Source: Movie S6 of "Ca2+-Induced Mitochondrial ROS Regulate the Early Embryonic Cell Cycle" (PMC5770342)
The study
The authors use Xenopus laevis oocytes, eggs and early embryos to study reactive oxygen species around fertilization and egg activation, and how these relate to calcium signalling, mitochondria and the early cell cycle. Ovarian oocytes are injected with RNA, matured in vitro with progesterone, then activated artificially by needle prick or laser wound.

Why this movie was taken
It tests the IP3 pathway by overexpressing the IP3 phosphatase Inpp5a, an enzyme that acts on IP3. Two panels, labelled in the frames: left, control oocyte; right, oocyte overexpressing IP3 phosphatase. The grey signal is most likely R-GECO, a genetically encoded calcium sensor (brighter when calcium rises), as in the paper's other calcium movies. Activation is probably by laser wounding; neither point is stated for this movie. The file opens with a text title card, which is not data. No clock or scale bar is visible in the frames supplied; frame interval and scale are not given.

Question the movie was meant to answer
How does the calcium signal behave over space and time in each oocyte, and does IP3 phosphatase overexpression make any difference?

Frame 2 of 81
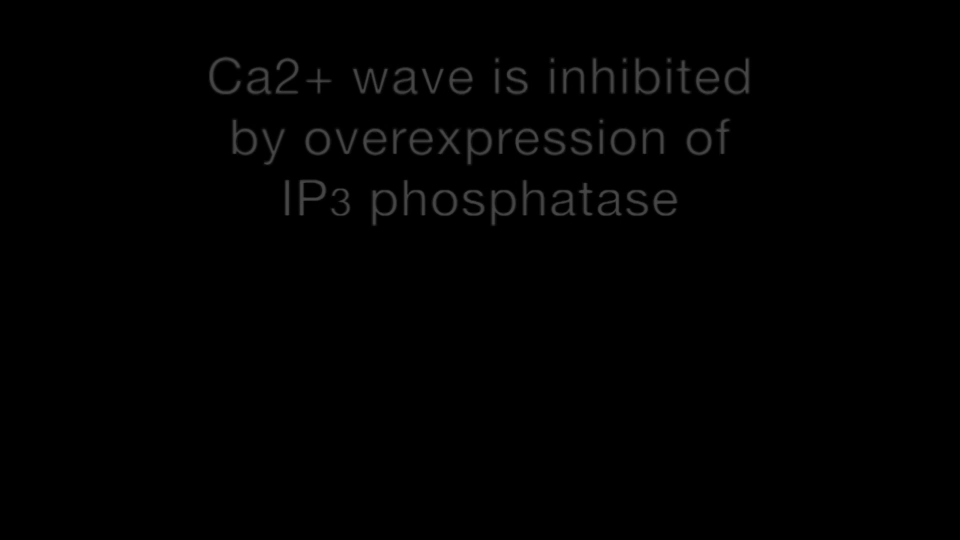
The system is the mature Xenopus egg, a single giant cell that progesterone has carried out of prophase and, from other work, into metaphase II arrest, where it waits for a calcium signal. Its endoplasmic reticulum stores calcium behind IP3 receptors. In eggs generally, sperm or a wound raises calcium locally. Phospholipase C makes IP3 from the membrane lipid PIP2, and IP3 together with calcium opens the receptors. Released calcium sensitises neighbouring receptors and can stimulate more IP3 production, so release spreads as a regenerative wave across a cell over a millimetre wide. That wave triggers cortical granule exocytosis, cortical contraction and, through CaMKII and calcineurin, exit from meiosis.

Inpp5a removes the 5-phosphate from IP3, giving IP2, which barely activates the receptor. Overexpressing it should drain the IP3 pool and test whether the wave needs IP3 or whether calcium entering at the wound can spread by itself. Even if spreading fails, a local rise at the wound could remain, because influx there needs no IP3.

No oocyte is visible yet: this frame holds only a title card asserting that the wave is inhibited. That is the authors' conclusion, so resting calcium and the response in either cell remain to be seen.

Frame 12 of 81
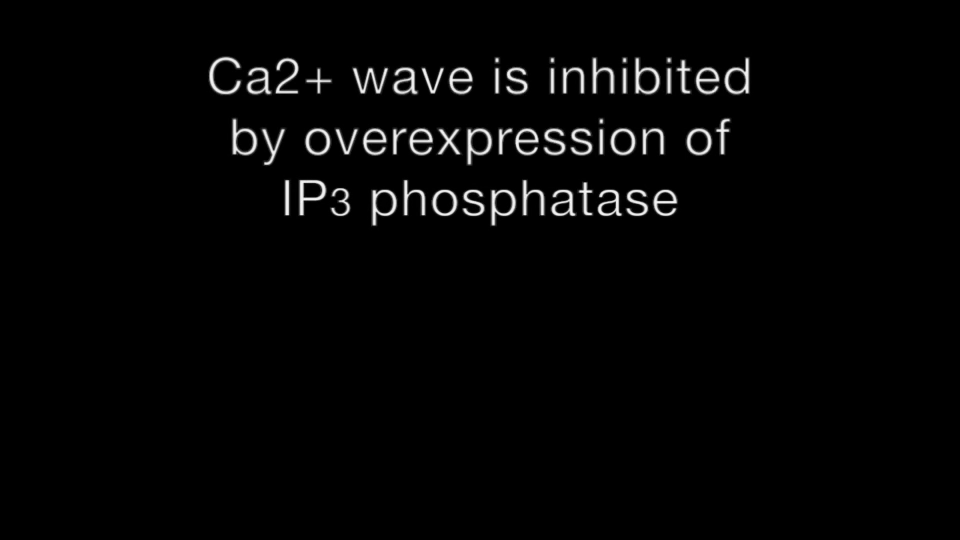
Neither oocyte has come into view, so this interval says nothing yet about calcium in the control or the Inpp5a cell; only the title card has faded in fully, and its brightening is not a sensor signal.

The comparison to come turns on a balance of rates. A wave can advance only if IP3 at its front is made, or already present, faster than it is removed, so that receptors there stay primed for the calcium arriving from behind. Extra phosphatase could therefore act in graded ways: a slower wave, one that dies partway, a longer delay before it starts, or no spread beyond the wound. "Inhibited" in the title does not distinguish these. Resting signal in each cell will matter too, because a dim Inpp5a oocyte could simply carry less sensor, whereas a local rise at its wound would show that the sensor works.

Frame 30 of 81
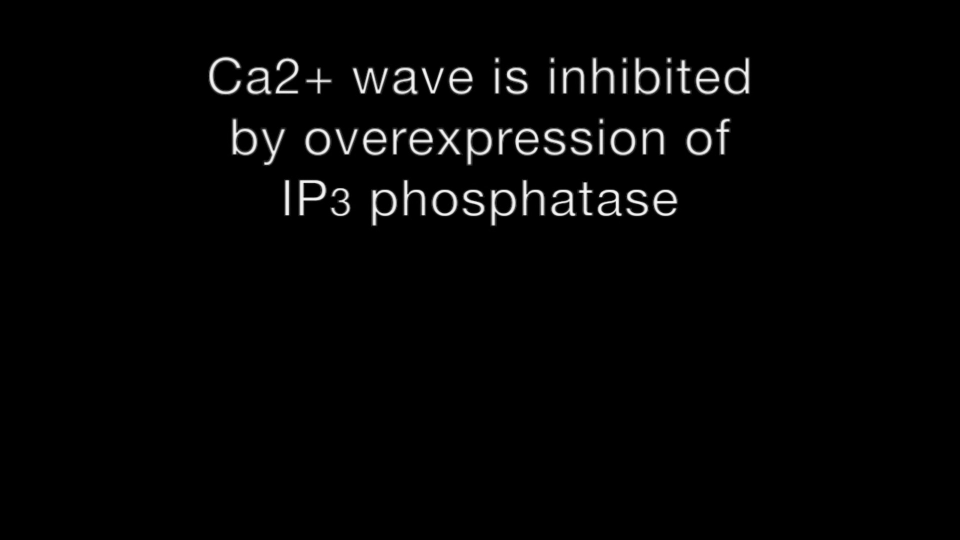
Neither oocyte is on screen yet: the title card simply holds through this interval, so the calcium state of the control and Inpp5a cells is still unknown, and these frames cannot be counted as a quiet period before activation.

One limit on the coming comparison is worth setting out. Inpp5a is expected to act downstream of phospholipase C and upstream of the IP3 receptor, so a failed wave would show that IP3 has to accumulate, but not which stimulus makes it. It would also leave open whether the oocyte had matured normally. In Xenopus generally, maturation reorganises the endoplasmic reticulum and sensitises its IP3 receptors, and the phosphatase is probably already present during that time if its RNA was injected beforehand. A poorly matured egg could therefore also fail to carry a wave, and calcium imaging alone may not separate the two.

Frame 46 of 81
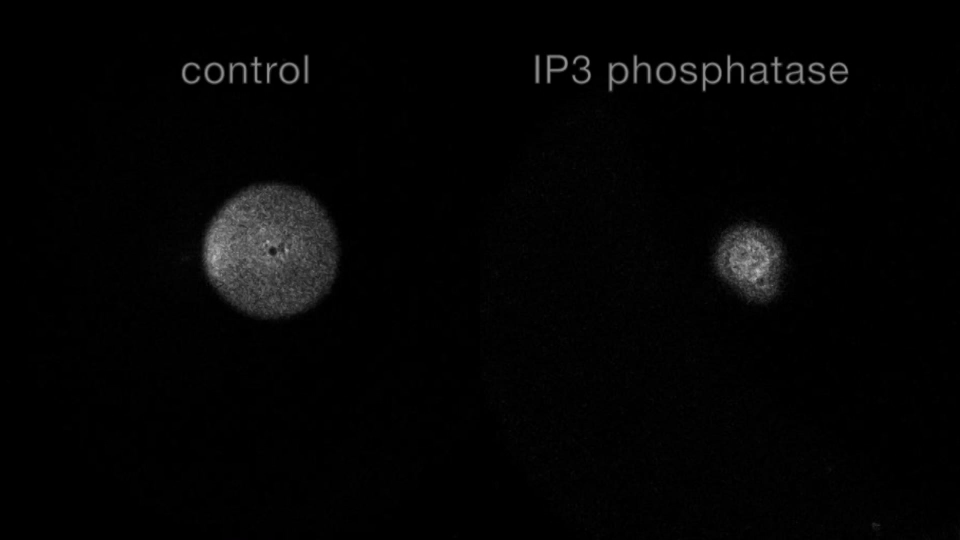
Both oocytes have now raised calcium locally, and only the control's rise is spreading. One recorded image precedes the response: the control shows a very faint spot, and the Inpp5a oocyte a faint territory with a definite border, probably paler cortex beside pigment. Its patch lies in the darker territory, so brightness cannot be compared between the cells. In the next image both patches are already there, so onset falls within one imaging interval; the fade-in affects the labels but not the egg images.

In one further step the control's patch widens by about 70% and stays a near-perfect disc with a sharp rim around a small dark point, probably the wound. That is what regenerative release predicts: receptors at the rim open strongly, and the front advances equally in all directions. Its rim is brighter toward the faint spot, perhaps because stores or sensor are denser there.

The Inpp5a oocyte's patch widens by only about 5% in that step and is now roughly half as wide, irregular and dimmer outward, which fits a local calcium source and diffusion, perhaps with weak release. Its sensor clearly works, so low expression cannot explain a complete failure. The patch is not just a younger wave of the same speed; a much slower one remains possible.

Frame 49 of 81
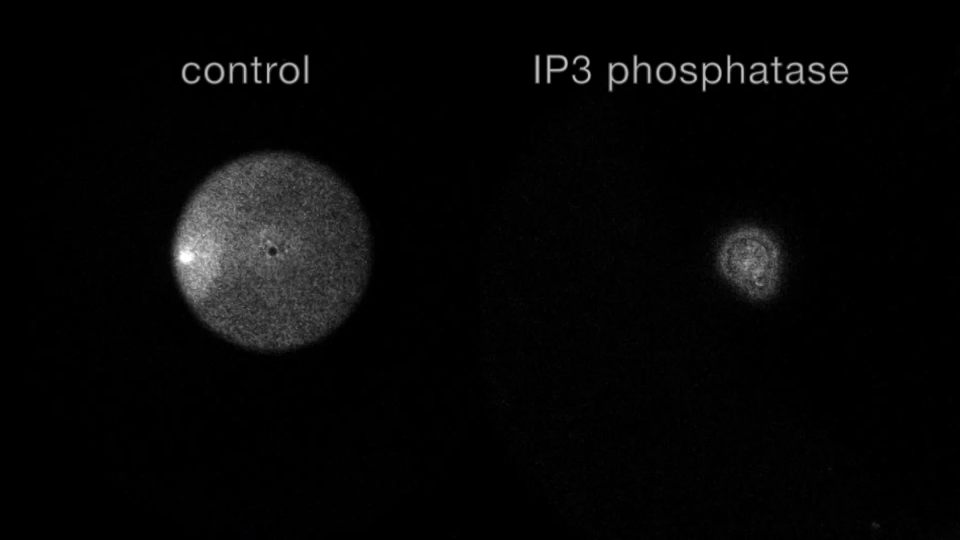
The control's wave is regenerating: its disc has widened by nearly half in one recorded step, still circular, still sharp-edged and still centred on the dark point, which supports that point as the wound. The faint spot lit up intensely only once the front reached it, so it responds to the wave and did not start it. The brighter zone around it keeps its inner boundary while the front moves on, marking a fixed territory. It may be the animal-pole maturation spot, where displaced pigment lets more fluorescence through, or the RNA injection site with more sensor; a control egg in the paper's EGTA movie has two such bright territories, and both cannot be the pole. Denser stores are also possible.

The Inpp5a oocyte's patch has not spread as a front. Its bright area keeps the same size while its total signal falls by about 8%, so local calcium is probably falling as pumps and resealing outpace supply. At the same time a very weak halo begins to rise just outside it, as diffusion from the wound would produce. This argues against a merely younger wave, and fits IP3 degradation leaving surrounding receptors unprimed. Faint concentric rings appear within the patch, perhaps uneven calcium clearance or wound-edge reorganisation.

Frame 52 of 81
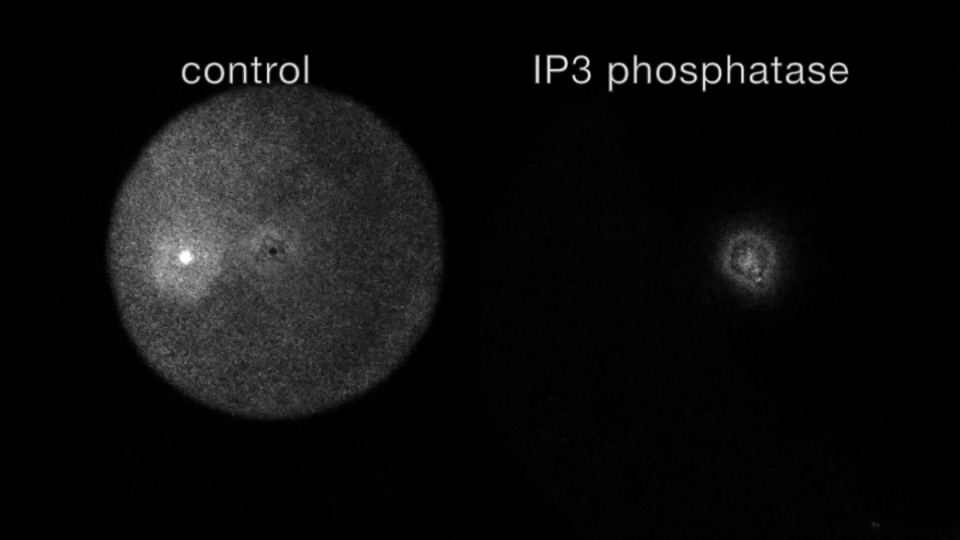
The control's wave is advancing at a steady pace: its radius grows by nearly the same amount at each new image (frame 51 repeats 50, so the apparent pause is not a stall). A front spreading by diffusion alone would slow with distance, so constant speed strongly supports renewed release at the rim. The front has passed the bright spot, leaving a bounded zone lit around it, yet it remains circular. Calcium therefore did not travel noticeably faster there, making thinner pigment or more sensor likelier than more excitable stores. Behind the front, signal stays raised, probably because calcium is cleared far more slowly than it is released.

The Inpp5a oocyte still has no travelling front. Inside the wound patch the bright core tightens and dims, a ring stands out around it, and the patch's outer edge stays where it was. Outside that edge the faint, blurred halo keeps rising and widening, as expected if calcium diffuses outward and is removed without recruiting new release. Its wound response is thus uncoupled from propagation, fitting too little IP3 nearby, although poor maturation remains possible.

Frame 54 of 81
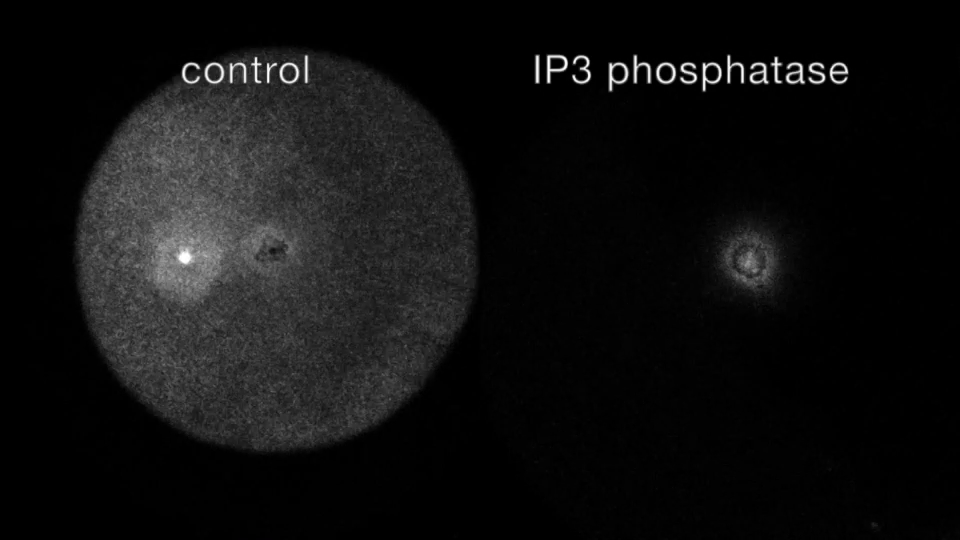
The control's wave is still regenerating its front rather than running down. Its radius gains about a fifth in one new image (frame 53 repeats 52), and the rim stays circular and abrupt, so receptors ahead still hold enough IP3 to be recruited on every side. Well behind the front the sensor signal dims slightly but stays far above its pre-wave level, suggesting clearance has begun slowly while release moves outward. At the wound, the small dark point becomes a larger irregular dark cluster within a faintly brighter collar. This is probably pigment or membrane material gathering during repair, since wounded Xenopus oocytes generally contract the cortex inward, but lost or blocked sensor could look the same.

The Inpp5a oocyte again recruits no release: its ring draws tighter around the core and its halo stays faint. That inward change could be wound closure as well as calcium removal, so shrinkage alone does not measure clearance.

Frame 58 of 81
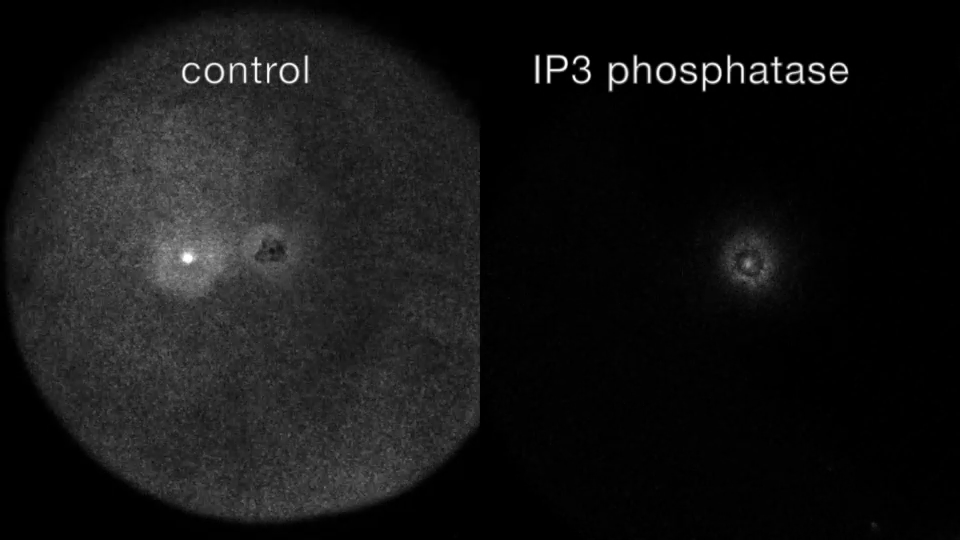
The control's wave is still regenerating and now occupies nearly all of the cell surface in view. Toward the bright spot and on the side opposite the label, its front gains almost the same distance in each of the two new images (the others are repeats). That keeps the constant speed expected of renewed release. Under the label the front gains almost nothing in the last image and its edge turns soft and dim. It has probably reached the egg's curved margin there, so this need not mean failed release. Behind it the signal dims further but stays well raised, consistent with slow clearance by pumps.

The bright spot has shifted very slightly toward the wound, and its surrounding zone has shrunk, perhaps the first cortical contraction, though the movement is small.

The Inpp5a oocyte still sends out no front. Its core shrinks within a dimming ring, as local calcium falls and the wound probably closes.

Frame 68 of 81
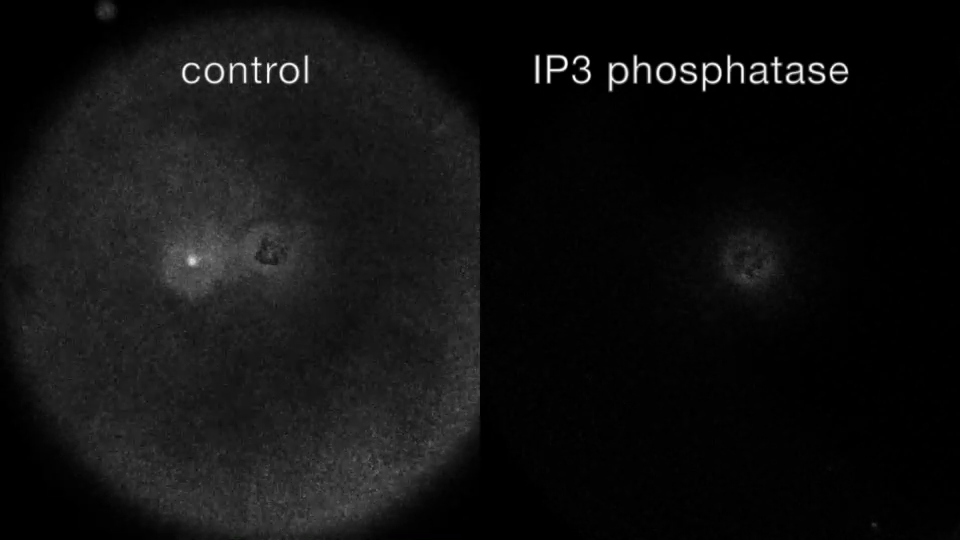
The control egg has finished its wave and is now clearing calcium. The last outward step brings the front to the egg's curved margin, where the edge turns soft all round, supporting the earlier reading that it met the margin rather than failed. The sensor signal then falls steadily, lowest in broad areas around and beyond the wound and higher toward the edge. Late arrival explains only part of this. Near the margin on the bright-spot side, signal has dropped by about a quarter since the wave arrived, while the diagonally opposite margin, reached at nearly the same time, has lost less than a tenth. Pumps or mitochondria may therefore clear calcium more slowly there, though the egg's curvature and focus could contribute.

The zone around the bright spot stays smaller, and the spot edges toward the wound, then drifts slightly back, consistent with weak cortical contraction. The wound's collar broadens.

The Inpp5a oocyte shows no delayed wave. Its bright core fades, leaving a dim patch with dark specks resembling the control's wound, so local repair probably proceeds without global release. Around it the faint halo still creeps outward and brightens while the wound itself dims. Calcium diffusing away would do this; scattered wound light alone would dim with its source.

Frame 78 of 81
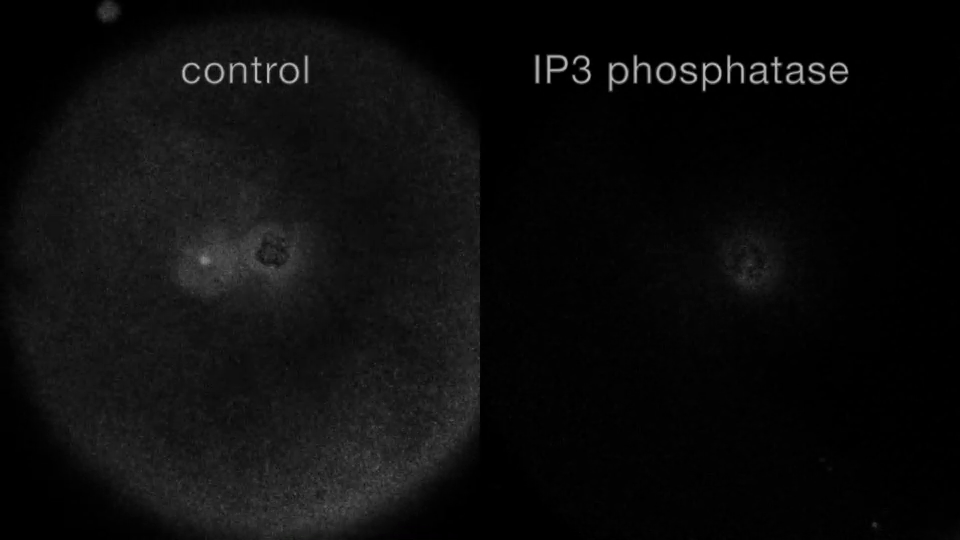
The control egg's cortex is now being drawn toward its wound while calcium continues to settle. The bright spot moves closer over four images, closing about a seventh of the gap, and then stops by the end of the interval; the wound barely shifts, so rotation of the whole egg is unlikely. That favours local actomyosin contraction around the wound, known in Xenopus oocytes, over contraction centred on the presumed animal pole, though both may contribute. The spot's lit zone now nearly abuts the wound's collar. The dark cluster grows to nearly twice its earlier area rather than compacting, so more pigment or other dark material is probably gathering at the wound as cortex moves in.

Signal keeps falling at about 5-6% per new image and remains highest toward part of the egg's margin; no second wave appears. The labels begin to fade, but the egg's signal keeps its earlier rate of decline, so this still reads as slow clearance, with some bleaching possible.

The Inpp5a oocyte keeps only a faint patch around its dark-specked wound, with a weak halo that still brightens slowly and no front. Within this recording, it made a local rise but never a wave, supporting an IP3 requirement for propagation. Altered maturation remains untested, and it matters: an immature oocyte in another of the paper's movies also makes a limited rise without a full wave.

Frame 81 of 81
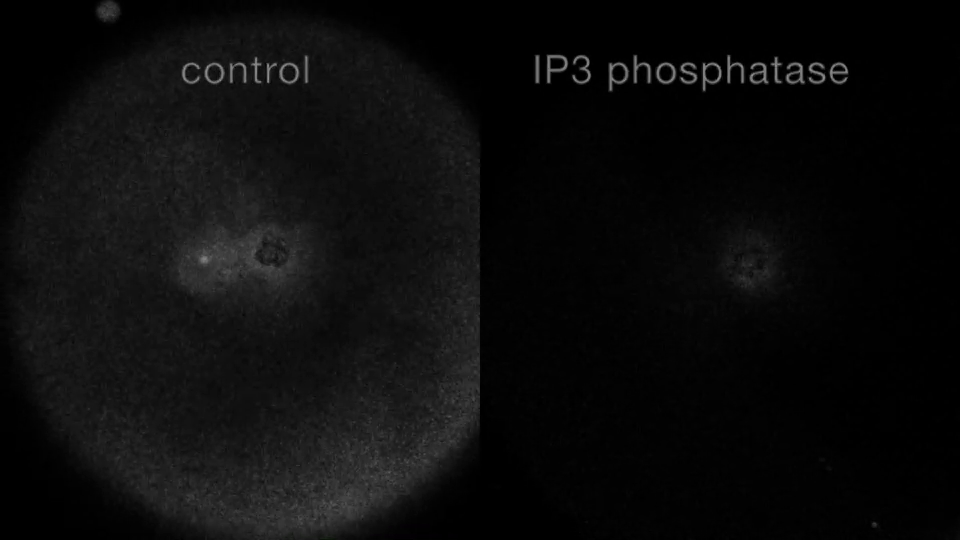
The control egg stays in its post-wave state, with calcium raised longest toward one margin and no second wave. Only one new image falls in this interval. The bright spot moves no measurable distance toward the wound, so the cortical pull has slowed or is too small to see in one step. The lit zone around the spot now runs almost continuously into the wound's collar, perhaps as cortex between them compacts. The egg dims by about 5%, the same step as before, while the labels fade much faster; the fade is in the labels, so the decline probably continues to report slow clearance, with some bleaching.

The Inpp5a oocyte still recruits no release. The last bright flecks inside its wound fade into a diffuse patch with dark specks, within the weak halo. Residual calcium is likely, but sensor-bearing cytoplasm gathering at the repair site could add to it: a mature egg carrying calcium-insensitive mCherry, in another movie of the paper, also brightens around its wound.

Across the recording, the control carried a regenerative wave to its visible margin, while the Inpp5a oocyte made only a local rise that decayed at the wound and leaked outward as a faint, slow halo. That fits IP3 being needed to spread the signal but not for the first rise at the wound. It remains one cell of each kind, without confirmation of equal maturation or wounding.

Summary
The egg stores calcium in its endoplasmic reticulum. From other work, IP3 and calcium together open receptors there, so release at one place can trigger release next to it and cross a millimetre-wide cell as a wave. Times are movie frames, because no interval is given; each recorded image is shown twice. The title card fills the opening, and one resting image of both eggs (frames 42–43) precedes the response.

By frame 44 both oocytes had raised calcium around a wound. The control's sharp-edged disc grew steadily, more than doubling its radius between frames 46 and 52, covering most of the visible surface by frame 58 and then reaching the egg's margin by about frame 60. Its signal then fell, consistent with pumps clearing calcium, and a bright spot was drawn toward the wound, probably by cortical contraction. That movement continued to about frame 76.

The Inpp5a oocyte's patch reached nearly its full size at once and sent out no front. Its core shrank and dimmed, leaving a weak patch with dark specks by frames 68–81, while a much fainter halo crept slowly outward around it.

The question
In the control, calcium spread from the wound as a near-circular wave at roughly constant speed, reached the visible margin and then declined slowly (frames 44–81). In the Inpp5a oocyte, calcium rose at the wound and decayed there, with only a weak, slow halo that looks like diffusion and no delayed wave through frame 81. The difference between these two cells is clear.

The movie answers the question partly. It shows loss of propagation with a preserved local rise, which fits IP3 being needed for spread. It shows one cell of each kind, with no inactive-enzyme control, IP3 measurement, or proof of equal wounding, maturation or sensor level. Maturation matters because an immature oocyte in another of the paper's movies also makes a limited rise without a full wave. The fades affect the labels and not the egg images, but onset is known only to within one image, and pigment makes absolute brightness hard to compare.

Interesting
1. The control's bright spot closes about a fifth of its distance to the wound between frames 52 and 76. The cortex is probably contracting; movement is fairly certain, its centre is not. A bright spot in a second control egg, in the paper's EGTA movie, also moves toward its wound. Track cortical beads and actin, with and without a myosin inhibitor.

2. Late control signal is highest along one part of the margin (frames 68–81). That margin still holds about 85% of its own peak at frame 80, while the opposite margin, reached by the wave at nearly the same time, has fallen to about half. Arrival time and fixed pigment therefore explain this poorly. Regionally slower clearance is possible; curvature or focus could contribute, so confidence is moderate. Use a ratiometric sensor, and block SERCA or mitochondrial uptake.

3. The Inpp5a wound keeps a residual patch, gains dark specks resembling the control's, and feeds a halo that brightens while the wound dims. Influx may support local repair without a global wave, but a smaller local rise also remains in the paper's EGTA movie (dose not shown), so influx may not be the only source. A mature mCherry egg also brightens around its wound, so part of the late signal may be gathered cytoplasm and not calcium. Confidence is moderate for the local rise, low for repair. Wound matched eggs with and without external calcium or a receptor blocker, with a calcium-insensitive reference, imaging actin and dye exclusion, and include catalytically dead Inpp5a.

